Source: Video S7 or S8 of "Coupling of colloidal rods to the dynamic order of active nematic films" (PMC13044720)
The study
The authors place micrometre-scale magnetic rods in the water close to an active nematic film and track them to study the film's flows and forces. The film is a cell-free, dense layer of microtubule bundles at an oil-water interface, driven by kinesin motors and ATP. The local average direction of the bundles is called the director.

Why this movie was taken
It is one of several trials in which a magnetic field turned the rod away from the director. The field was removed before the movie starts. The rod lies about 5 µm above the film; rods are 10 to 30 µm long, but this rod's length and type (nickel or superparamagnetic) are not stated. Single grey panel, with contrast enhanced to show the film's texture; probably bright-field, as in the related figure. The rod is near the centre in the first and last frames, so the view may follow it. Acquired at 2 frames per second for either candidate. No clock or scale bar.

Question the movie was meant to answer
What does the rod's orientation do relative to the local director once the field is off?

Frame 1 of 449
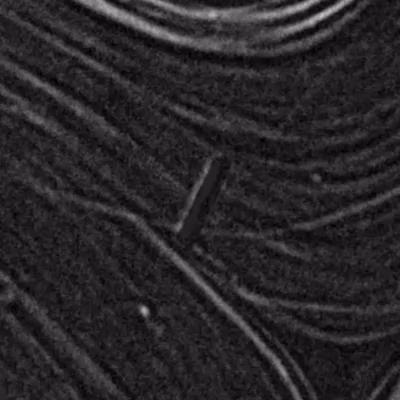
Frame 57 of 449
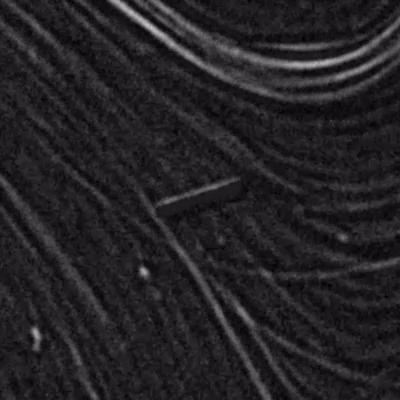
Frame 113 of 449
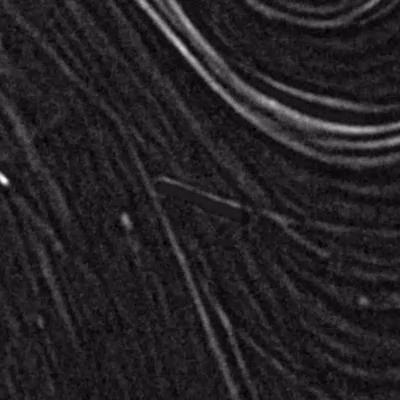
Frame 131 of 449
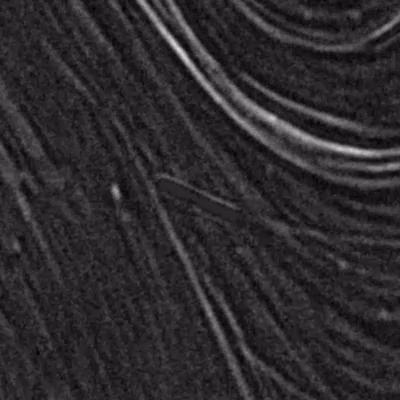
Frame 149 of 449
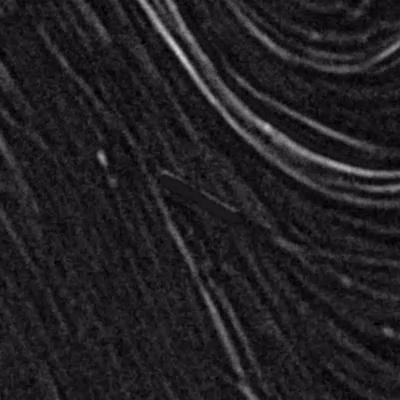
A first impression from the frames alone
The rod's turning rate peaks at the wrong angle for simple shear and partly fits a director torque. Seen: after the early jump the rod almost stalls while still 75–80° from the trailing bundle. It turns fastest later, when the gap is about 65° to 45°, and slows again below about 45°. Established: steady simple shear turns a thin rod fastest when it lies across the flow and ever more slowly as it aligns. A nematic aligning torque vanishes at perpendicular and peaks near 45°. Inference: a stall near perpendicular followed by peak turning near 50° looks like an elastic torque added to the flow. The notes mention the fast phase but do not set the stall against the shear prediction. Against it: the slowing below 45° and the long-held 10° gap do not fit a strong elastic torque. The nearest flank particle also seems to rise less around frames 13–26, so the shear itself may have paused.

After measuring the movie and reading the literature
Rod's pause and spurt follow film's changing flow
In one movie, a tiny rod above an active film pauses when the flow beneath it weakens and turns faster when the flow strengthens, so this pause and spurt do not require an elastic pull from the film.

A rod held above an active microtubule film was turned by a magnet and released. The first reader saw a quick swing, a stall, a late fast phase and a slowing, and proposed an elastic torque from the film's director added to the flow.

Limits first. The explanation below holds for one movie. The same flow test in two other trials mostly failed: it missed the stop-start turning in one, which has repeated frames, and matched only two late windows of five in the other. The peak here is under-predicted in all nine settings. No independent particle measurement of shear succeeded.

The timing is real. The rod falls from 65.5° to 33° in twelve frames, stands still in frames 13-26 (0.00±0.08° per frame), reaches -1.08±0.04 in frames 90-103 and drops to -0.39. The averaged director around the rod puts the stall about 69° from alignment; the 75-80° figure uses one bundle at the rod's tail. The rod crossed perpendicular during the early swing, at its fastest.

I fitted the film's velocity gradient around the masked rod and asked how fast a passive thin rod should turn, with nothing adjustable. Injected shear was recovered accurately. Fitted shear is near zero in the stall and 0.48-0.70° per frame in frames 65-103. The stall is predicted in nine of nine settings (-0.10 to +0.06). Across nine time windows the prediction correlates with turning at 0.70-0.93, against 0.60 for sin(2 x gap), and five to nine windows agree within two standard errors. The director term is clearly positive in none of nine settings, negative in three. One of four earlier, wider fits did favour it, so a small term is not excluded. But the term itself changes only from 0.69 to 0.99 while turning goes from nothing to its peak, and stays at 0.98 when turning drops. It cannot set the timing. Extensional flow has the same angular form anyway.

In neither of two scorable trials did the rod stall near perpendicular: one plateaus about 43° and 30° away, the other 10-20°.

The paper already proposes shear plus extension, varying in time, and argues against elasticity. It does not show this trial separately.

One loose end: in frames 1-6 the rod turns -4.9° per frame while the fitted flow gives at most about -0.3. A similar excess appears in the Fig. 5 trial. Its cause is untested; residual field and stored stress cannot be separated here. The frame rate, 1 or 2 per second, does not affect these comparisons.

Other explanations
1) Extra director torque ~ sin(2 x gap): about 12%. For: one of four wide-region fits favours it (radius 90, frames 14-113: R2 0.68 to 0.76, coefficient 0.23, interval 0.10-0.42; the other three include zero), and the peak shortfall leaves room for it. Against: in the window test 0 of 9 settings give a coefficient whose interval lies above zero; 6 include zero and 3 are negative. sin(2 x gap) changes only 0.69 to 0.99 over the windows, while the rate changes from 0 to -1.08 and then falls to -0.39 with sin(2 x gap) still 0.98. A small term cannot be excluded. Extension of the flow has the same angular form, so form alone cannot identify elasticity.
2) Steady simple shear: rejected (R2 -0.87).
3) Time-varying residual magnetic or unseen water-layer torque in frames 13-131: about 10%; not tested.
4) Tracking or frame artefact: about 3%; overlays fit, no repeated frames, gradients are insensitive to recentring.
5) Frames 1-6 are a separate matter: rod -4.9 vs flow about -0.03 to -0.33. Residual field, lagged field removal or stored deformation; cause cannot be told.

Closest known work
PMC13044720 (opened; the source and the only paper opened): same system and same proposed mechanism, time-varying shear plus extension without elastic torque. Left as new: only a per-window check in one movie, with the director-torque term tested. Abstracts only, not opened: PMC11424714 (theory, disk rotating in a weakly nematic film; embedded and no gradient tracking), PMC5869621 (simulated nanorods in shear near a wall; steady flow), PMC6420569 (nano-rods in a passive nematic, elastic interaction).

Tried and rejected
Particle-pair shear: a tracked point was on the wrong feature; its values (shear 0.38 in the stall, 0.29-0.59 later) did not show a lull and are discarded for bad tracking, so shear rests on texture fitting alone. Radius 120-130 px flattens the peak. s009 director estimates flip between about -5 and -65 to -85. s009 and s010 contain 24 and 35 near-identical frame pairs, including long frozen openings, so only plateau angles were used. Frame rate unsettled: s007 matches Fig. 5 (S5), which could make the main file S6 at 1 fps; all main-movie rates are per frame.

